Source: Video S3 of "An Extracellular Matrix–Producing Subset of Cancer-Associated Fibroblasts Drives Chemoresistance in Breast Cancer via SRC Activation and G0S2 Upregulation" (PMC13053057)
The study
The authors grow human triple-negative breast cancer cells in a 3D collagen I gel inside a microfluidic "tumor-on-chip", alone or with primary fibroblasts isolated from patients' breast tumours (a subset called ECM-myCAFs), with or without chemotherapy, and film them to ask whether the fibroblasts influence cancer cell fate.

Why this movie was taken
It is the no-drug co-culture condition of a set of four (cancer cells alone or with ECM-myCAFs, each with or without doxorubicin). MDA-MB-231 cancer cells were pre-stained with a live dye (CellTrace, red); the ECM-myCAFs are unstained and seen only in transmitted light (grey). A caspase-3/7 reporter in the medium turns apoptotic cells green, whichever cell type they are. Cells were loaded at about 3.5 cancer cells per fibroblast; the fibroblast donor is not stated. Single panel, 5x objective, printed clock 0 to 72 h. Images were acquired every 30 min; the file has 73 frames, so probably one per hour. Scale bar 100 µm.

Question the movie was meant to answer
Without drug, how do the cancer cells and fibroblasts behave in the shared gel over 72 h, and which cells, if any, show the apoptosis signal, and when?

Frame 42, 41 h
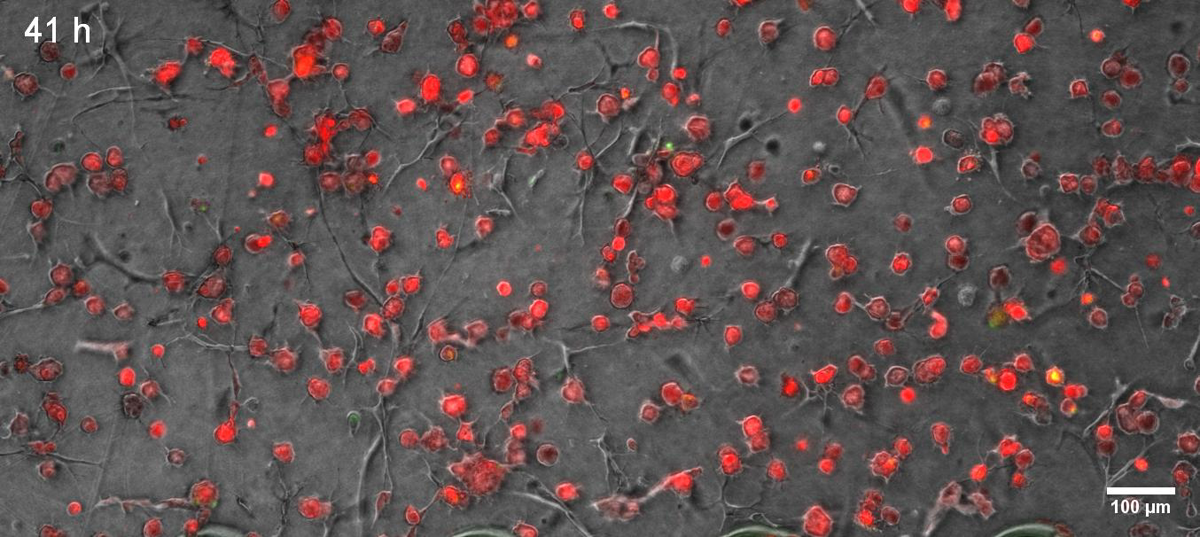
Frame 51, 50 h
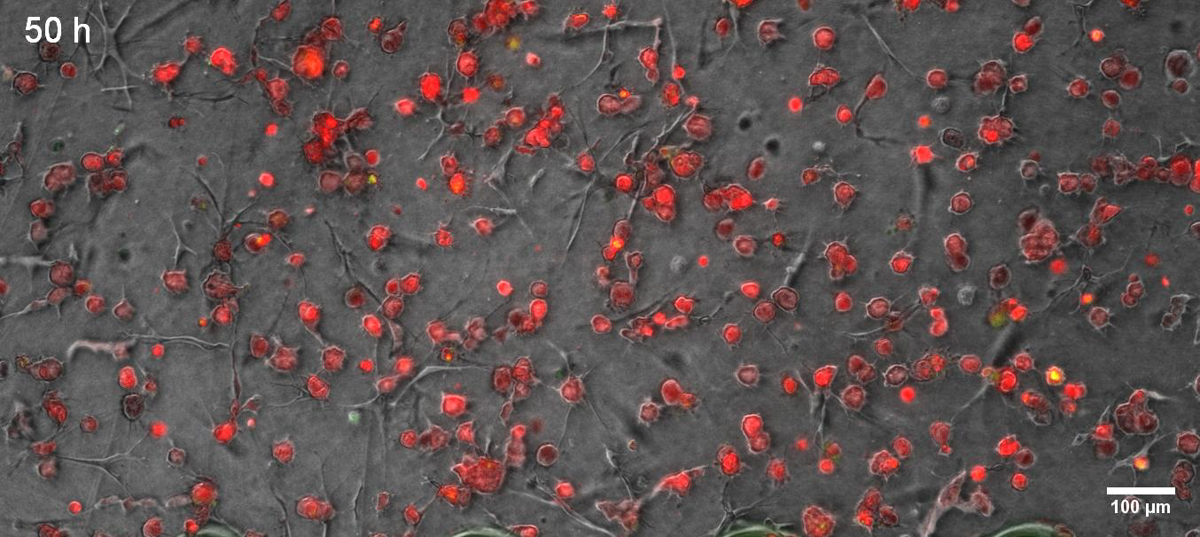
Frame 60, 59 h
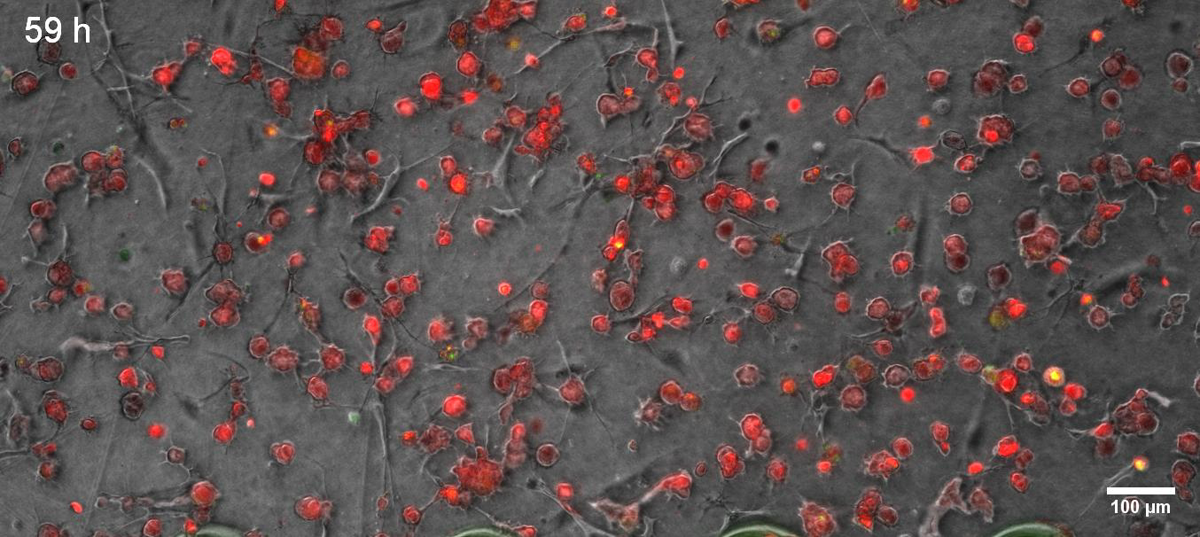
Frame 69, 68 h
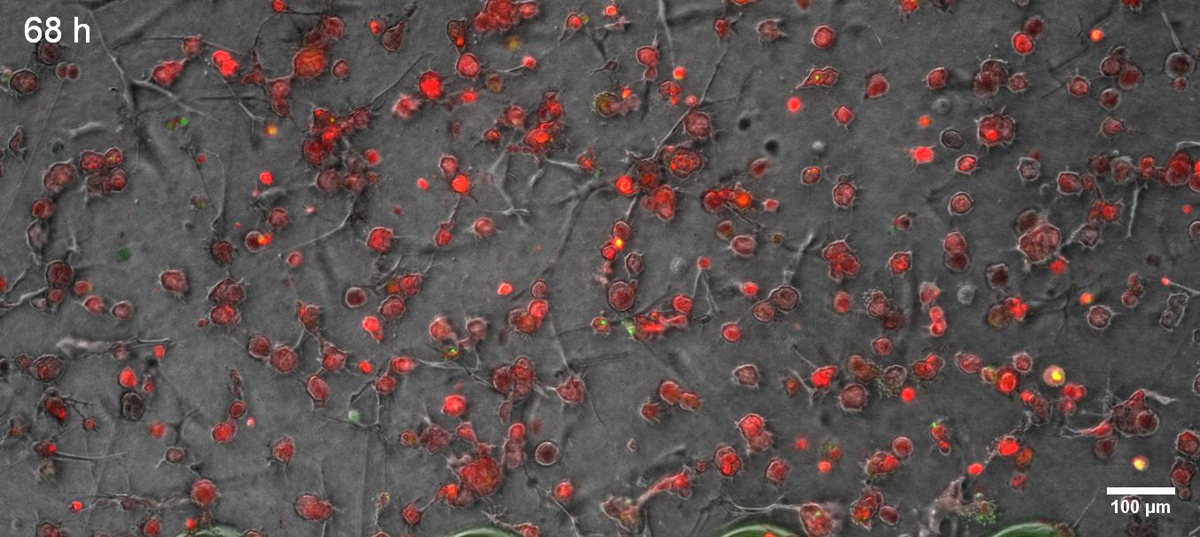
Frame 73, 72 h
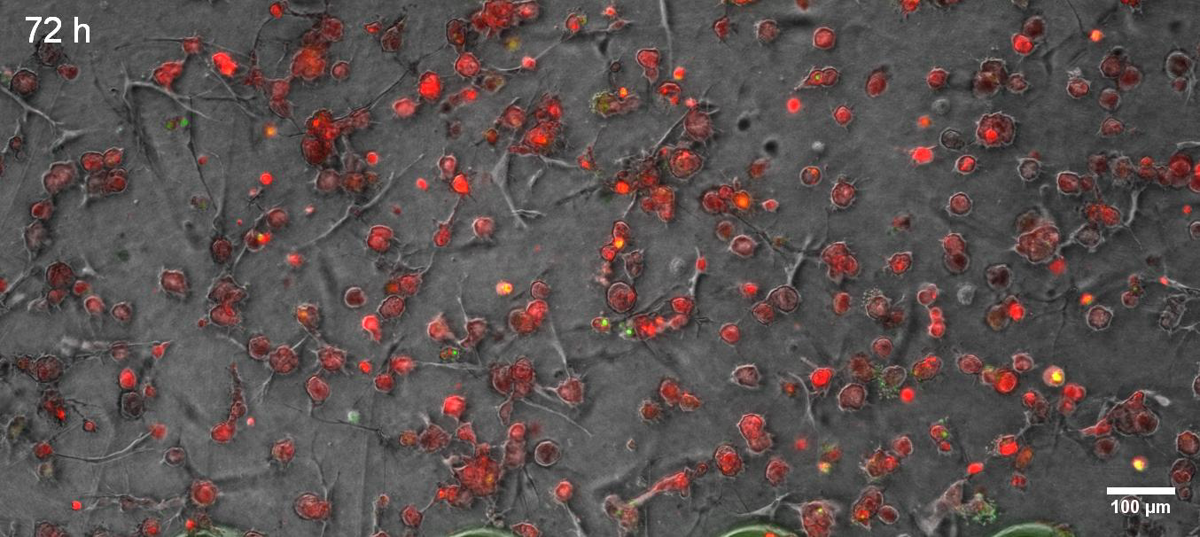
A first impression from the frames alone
A caspase-3/7-positive cell loses reporter, keeps its CellTrace and regains a smooth outline. Seen: this cell is ragged from 8 h and clearly reporter-positive by 20-23 h, with a strong signal near 37 h. Between about 55 and 61 h the reporter fades. The cell then looks compact, smooth-edged and strongly CellTrace-labelled to 72 h, with few fragments around it. Other dying cells here tend to lose both signals together, which suggests leakage; this one keeps its dye. Known: some cells recover after executioner caspase activation (anastasis), and CellTrace stays covalently bound to proteins even in a fixed-like corpse. Inference: this could be recovery, a compacted corpse whose reporter-bound DNA has degraded, or a second cell now occupying the spot. The notes follow this cell only to 23 h.

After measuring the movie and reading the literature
A dying tumour cell that only seems to recover
One tumour cell bursts, turns death-signal green, then dims and looks smooth again, but dead bodies here also lose the signal and keep their dye, and the spot may have held two cells, so recovery is not shown.

What cannot be tested comes first. One 5x focal plane, merged colours and no membrane dye cannot show whether this spot holds one cell or two, or whether its late body is alive. Shape overlap and rim contrast were tried as life/death tests and did not discriminate.

What is seen, in one cell: a large red cell beside an upright fibroblast process throws out fragments between frames 8 and 9, becomes caspase-3/7-positive from about 15-20 h and peaks at about 30-37 h. It then fades to about 15% of peak, leaving a compact, bright red, smooth-edged body at 72 h. The fade is gradual from about 32 h and incomplete. Green in the whole field keeps rising, so bleaching and rescaling are excluded.

The contrast with other dying cells does not hold. Of reporter signals peaking before frame 51, 19 of 23 here and 12 of 15 in the untreated mono-culture fall below 40% of peak; 5 of those 19, including this one, and 4 of those 12 keep at least 80% of their dye. At least three of these are small static bodies that look like corpses. Losing reporter while keeping CellTrace is therefore not evidence of recovery.

The late smooth body remains to be explained. I lean, at about 45%, to two cells: the object began large with a ring inside a ring, and the green is a compact spot that moves about 8 µm inside the red body. One of 14 other events viewed in S1 and S3 shows a live cancer cell taking in a green body, which then fades, in a movie without fibroblasts. Uptake was not seen at the target, nested cells were not counted across the field, and a nucleus could mimic the inner ring.

A compacted corpse is nearly as likely (35%): the area shrinks steadily and dye does not dim, unlike ordinary low-green cells, which keep a median 65%. Against it, the late shape changes more than three matched corpses do (0.85 against 0.95-0.98), but the wider comparison overlaps. True recovery is least favoured (about 10%): fragmentation was overt, and no division or travel followed.

The source paper reports none of this; Figures 2-4 are stills and population measures, and its Methods read green at fixed positions. Recovery in MDA-MB-231 after drug, release of inner cells and engulfment by breast cancer cells are already published. What is left is one unproven example, and a caution: a faded reporter in these movies is not a rescued cell. Confocal stacks of two-colour cancer cells with a membrane-integrity dye would decide it.

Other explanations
1. Compacted corpse with decayed reporter (about 35%). For: at least 3 static corpse-like bodies fade and keep dye (S3 x926; S1 x515, x259); steady shrinkage and undimmed dye; little net travel. Against: late shape changes (their 3-h overlap was 0.95-0.98 late against 0.85 for the target) and the re-formed rim, neither decisive given a check.
2. One cell recovering from caspase activation, anastasis (about 10%). For: smooth rim after a positive stage; published in this line after drug. Against: overt fragmentation about 7 h or more before green appears, no division, little travel, and the same fade in corpses. The burst-to-green delay alone is weak evidence: S3 x687 also bursts before turning green.
3. Neighbour or focus substitution, other (about 10%). For: one 5x wide-field plane. Against: the upper neighbour stays separately visible, and target path averages 0.5-0.8 px/h, with single early steps of about 2 px.

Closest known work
PMC10290709 (opened at passages), nearest to the recovery reading: MDA-MB-231 with a heritable caspase-history reporter regain shape and divide after adriamycin withdrawal; about 18% positive, about 2% after mock treatment. Differs: drug, 2D-type culture assays, lineage proof. So recovery in this line is known; only an undrugged, directly watched case in gel would be new, and it is not shown.
PMC9102690 (opened at passages), nearest to the nested-cell reading: entosis review; 12-18% of inner cells released alive in MCF7 and MCF10A. Left over here: MDA-MB-231 in collagen with a caspase signal, unproven.
PMC9632905 (opened at passages): senescent MCF-7 engulf and digest neighbours. Here no drug, and in S1 the prey is caspase-positive.
PMC8034728 (opened at passages): same chip, dyes and STAMP; no matching passage on loss of green.
PMC12523579 (opened, only abstract matched); PMC10418304 (opened, no match); PMC9942801 (abstract only).

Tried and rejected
Reporter loss plus dye retention as a sign of recovery: rejected; of faded early peaks with red above 80, 5 of 19 in S3 (including the target) and 4 of 12 in S1 keep at least 80% of their dye, and at least 3 of these look like static corpses. Caveat: fixed windows can catch neighbours (x669, x892) and x978 is a weak reporter case.
Bleaching or rescaling: rejected.
Shape overlap and rim contrast as a life/death test: failed to discriminate.
Early size by watershed: neighbour not split at frames 1 and 21, so those two areas are unreliable; frames 4-8 give 396-408 px.
Tracking failed for one corpse control (x1055).

